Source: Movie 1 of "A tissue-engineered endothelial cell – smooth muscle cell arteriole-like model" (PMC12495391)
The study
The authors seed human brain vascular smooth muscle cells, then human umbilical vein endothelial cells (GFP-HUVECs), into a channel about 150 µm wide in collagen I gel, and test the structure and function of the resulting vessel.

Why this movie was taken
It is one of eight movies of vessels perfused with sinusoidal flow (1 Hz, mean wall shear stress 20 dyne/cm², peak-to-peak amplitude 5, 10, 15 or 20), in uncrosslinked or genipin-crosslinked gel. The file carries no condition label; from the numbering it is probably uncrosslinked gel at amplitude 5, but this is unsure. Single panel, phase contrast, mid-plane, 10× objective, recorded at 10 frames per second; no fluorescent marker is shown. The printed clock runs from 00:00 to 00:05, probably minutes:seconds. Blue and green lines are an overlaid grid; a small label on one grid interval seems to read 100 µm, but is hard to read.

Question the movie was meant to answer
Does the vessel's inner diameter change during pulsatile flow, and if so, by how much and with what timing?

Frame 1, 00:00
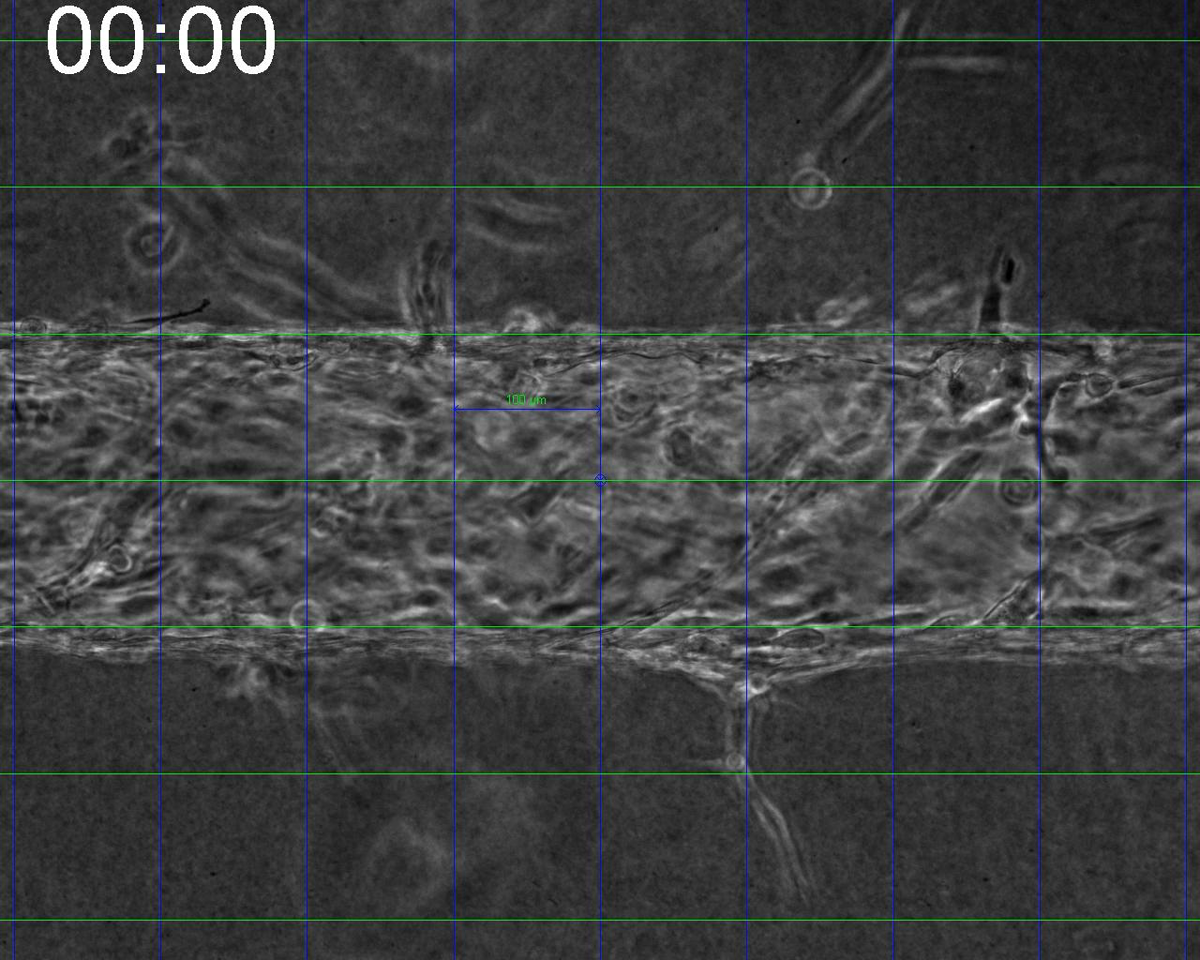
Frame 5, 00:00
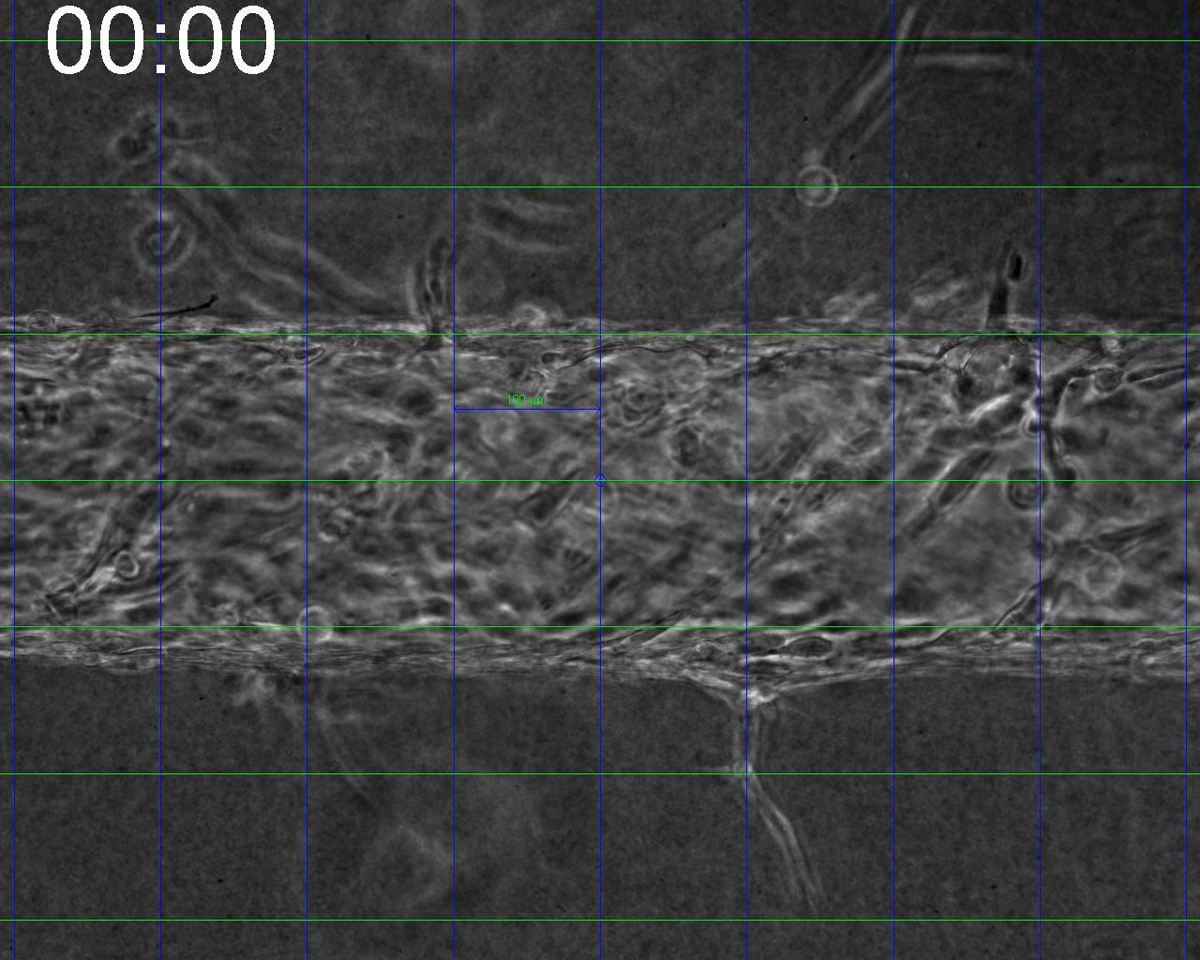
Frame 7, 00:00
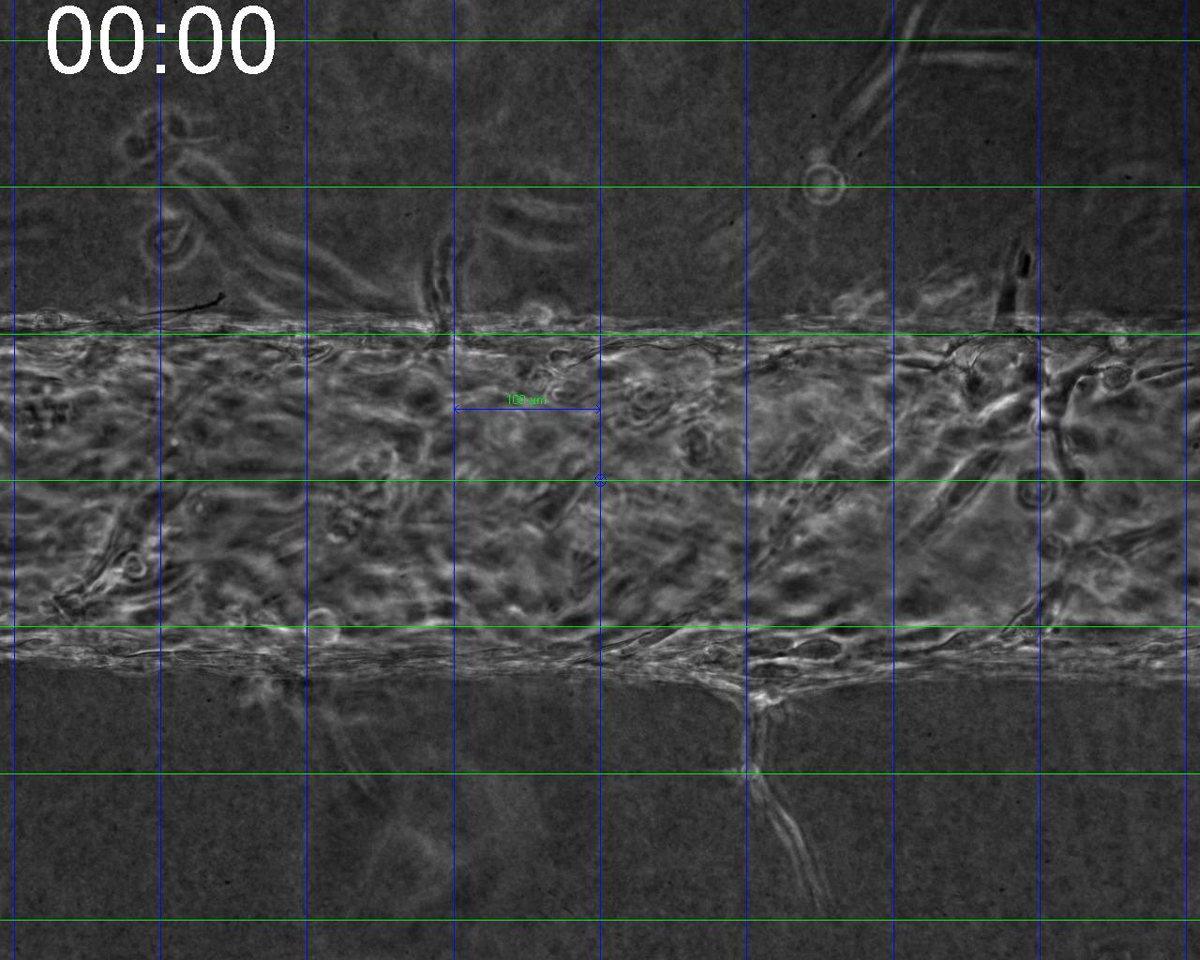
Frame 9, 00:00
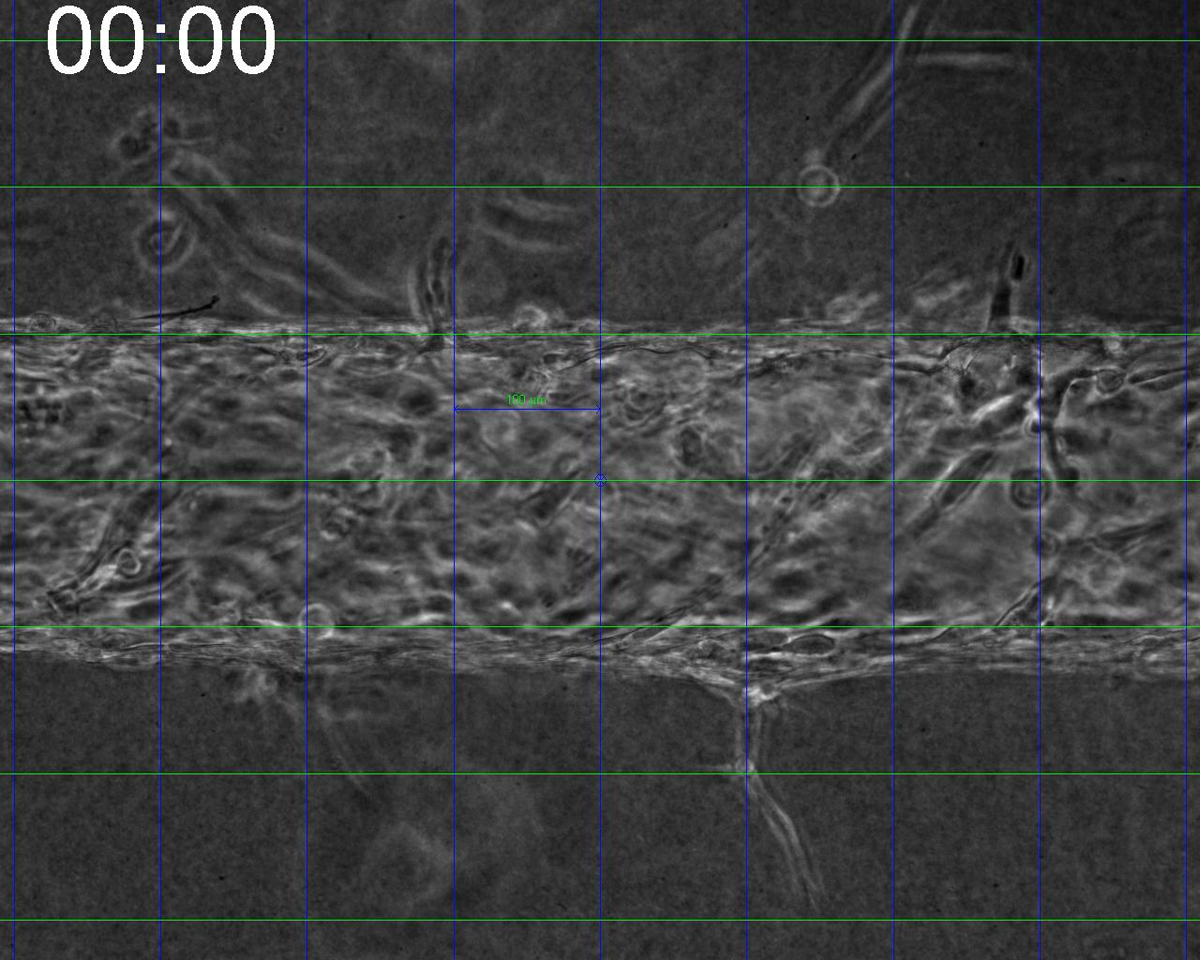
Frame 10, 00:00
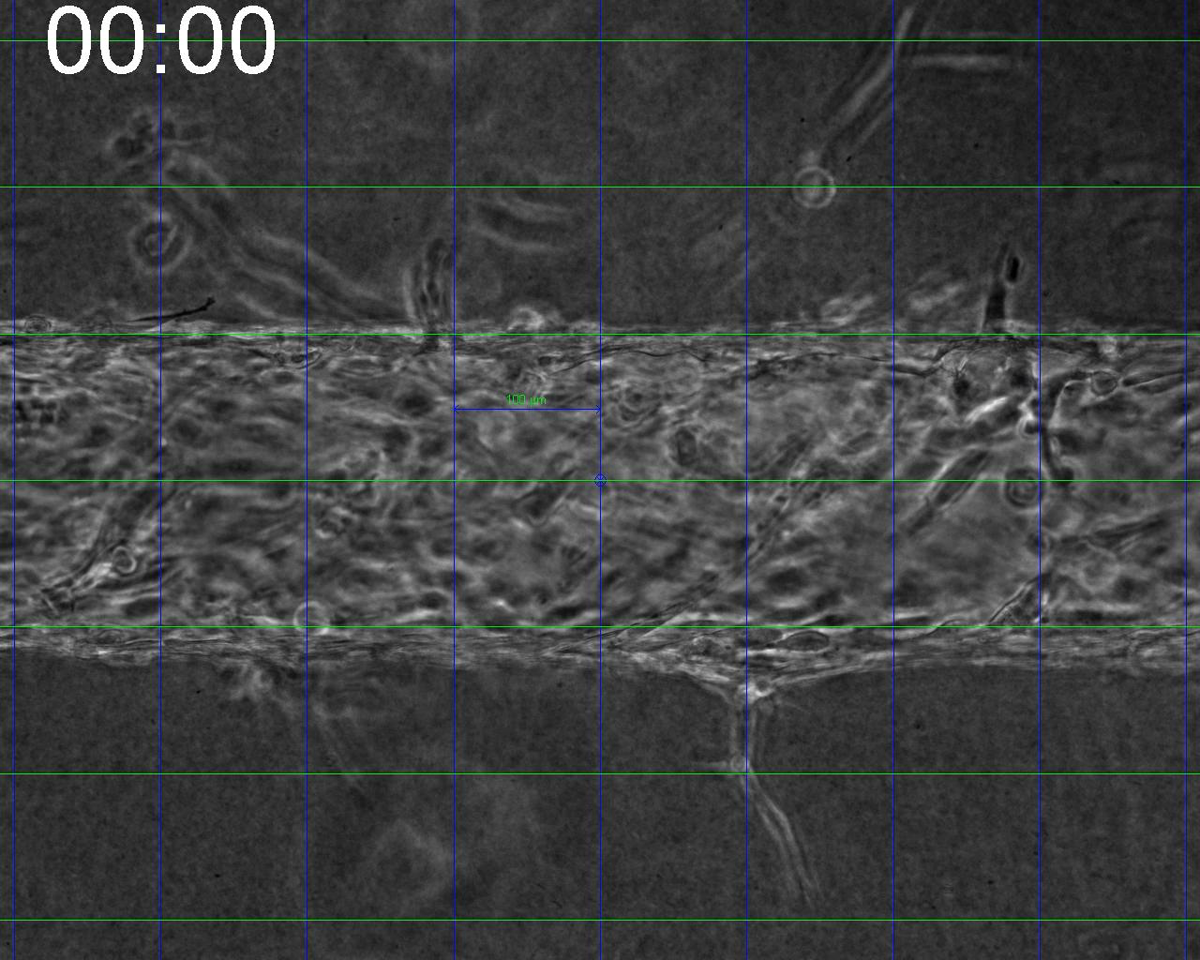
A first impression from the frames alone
Vessel compliance may cancel most of the intended shear pulse. The vessel cycles by about 15 µm around roughly 205-210 µm, a 7% swing. At a given flow, wall shear in a round tube scales as flow divided by diameter cubed. If this is the amplitude-5 condition (flow swings from 17.5 to 22.5, a ratio near 1.29) and the diameter peaks with the flow, the diameter term changes by a factor near 1.23. Wall shear would then swing only about 4%, against the nominal 25% or so. The endothelium would feel mainly cyclic stretch. A stiffened vessel would feel nearly the full shear pulse, so stiff and soft gels would differ in stimulus as well as stiffness. The condition and the flow-diameter phase are unknown.

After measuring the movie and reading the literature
Soft vessel's stretch may blunt its shear pulse
A soft engineered vessel widens and narrows by about 7% with each pump beat, which could weaken the shear pulse its cells feel, but no movie shows the flow, so the weakening is calculated and not seen.

The missing test comes first: no movie or figure opened records flow or near-wall velocity, so cancellation of shear was measured in 0 of 6 movies. What follows separates the seen motion from calculated shear.

A soft vessel is not a fixed pipe. It widens as pressure rises, and at a given flow wall shear falls with the cube of diameter. The motion is real. In the main movie the lumen walls part and close at 1 Hz by 14.4 ± 0.4 µm in 10 of 10 cycles, 7.1% of the plotted 202 µm mean. All 10 wall boxes move outward together in each of 6 movies, and injected shifts are recovered. The same soft vessel swings 22.5, 29.4 and 32.2 µm in three further movies; one crosslinked vessel moves 0.6 and 1.3 µm in two.

The reader's arithmetic holds only on its assumptions. With amplitude read as peak to peak and no lag, the main movie's swing of 5 dyne/cm² becomes 0.8. More than half is lost in 2 of 4 soft movies on this reading and in none if the labels mean ±, under which the main movie keeps 5.8 of 10. The paper uses both conventions. A 40° lag restores 3.3, 60° restores 4.8, and 90° amplifies to 6.7. Flow stored in the wall is about half the nominal flow amplitude, so the swing should also vary along the 1 cm vessel.

The strongest adverse result is the dose response. A fourfold nominal amplitude gives only 2.13-fold dilation in the soft vessel and 2.03-fold in the crosslinked one. The latter strains under 1% and should be linear, so the pump probably did not deliver amplitudes in proportion. If the largest setting was true, the smallest delivered about 9.7 and the local swing is about 5.5, close to the intended 5. Compliance would still remove some 43% of that pulse.

The comparison of gels may be confounded by size and flow: strain differs about 16-fold, modulus about 4-fold. That cause is untested, with one vessel per gel.

The source plots diameter, with percent axes that do not fit the micrometre axes, and in the passages read does not discuss altered shear. Lower modelled shear in dilating soft channels is already in print (PMC12412620).

Verdict: pulsation confirmed; partial loss of shear pulse likely in this soft vessel; loss of most of it improbable (0.25). Simultaneous flow, pressure and diameter would decide.

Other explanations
1. Flow and diameter out of phase by over 50°: shear kept or amplified. No flow record excludes it; elastic wall and Fig. 4A labels argue against, wall storage (up to about 35° inlet to outlet) partly for. 0.2.
2. Amplitude is ±, not peak to peak: loss about 40% in the main movie. Text and legend say peak to peak, panel headings say ±. ±20 on mean 20 would stop flow each cycle, which argues against. 0.4.
3. Delivered pulse not proportional to label: similar sublinear rise in 1 soft vessel (4 movies) and 1 crosslinked vessel (2 movies). Undercuts the reader's flow ratio 1.29. 0.6, compatible with some cancellation. Untested: needs the pump record.
4. Active muscle contraction: 1 Hz lock and much smaller swing in crosslinked gel argue against; paper calls it stretch/recoil and did no contractility test. Below 0.05.
5. Drift, focus or grid artefact: opposite motion in 10 of 10 boxes in 6 of 6 movies. Below 0.03.

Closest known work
Nearest: PMC12412620 (opened): alginate-tyramine channels; measured dilation lowers calculated velocity and modelled maximum wall shear in soft versus stiff channels. Same: compliance-dependent loss of shear. Differs: 0.5 Hz on/off pulses, peak shear rather than cycle swing, no phase or storage. Left as new: only the estimate for this cell-lined collagen vessel, its dependence on phase and label, and the shared sublinear dose response.
PMC4492743 (opened): shear and strain imposed independently at set phase alters endothelial genes; shows phase matters, but diameter cannot change shear.
PMC13388534 (opened): carotid simulations, distensible walls change WSS measures little to moderately; this goes against a general strong effect, in a different flow regime.
PMC5112904, PMC10490597: search openings only, stress phase angle.

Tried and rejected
Axial tissue motion as a shear-phase proxy: dilation leads it by 12-18° in 4 of 4 soft movies and 78-82° in 2 of 2 crosslinked; size ratio 0.70-0.80 in soft while calculated shear would rise 16-fold. It may reflect end pressure or tubing motion, so it gives no flow phase; if shear drove it, it speaks against near-total cancellation. Bead or particle velocimetry: not possible at this frame rate. Drift, duplicate frames, grid locking: excluded. First tracking script gave no output and was rewritten.

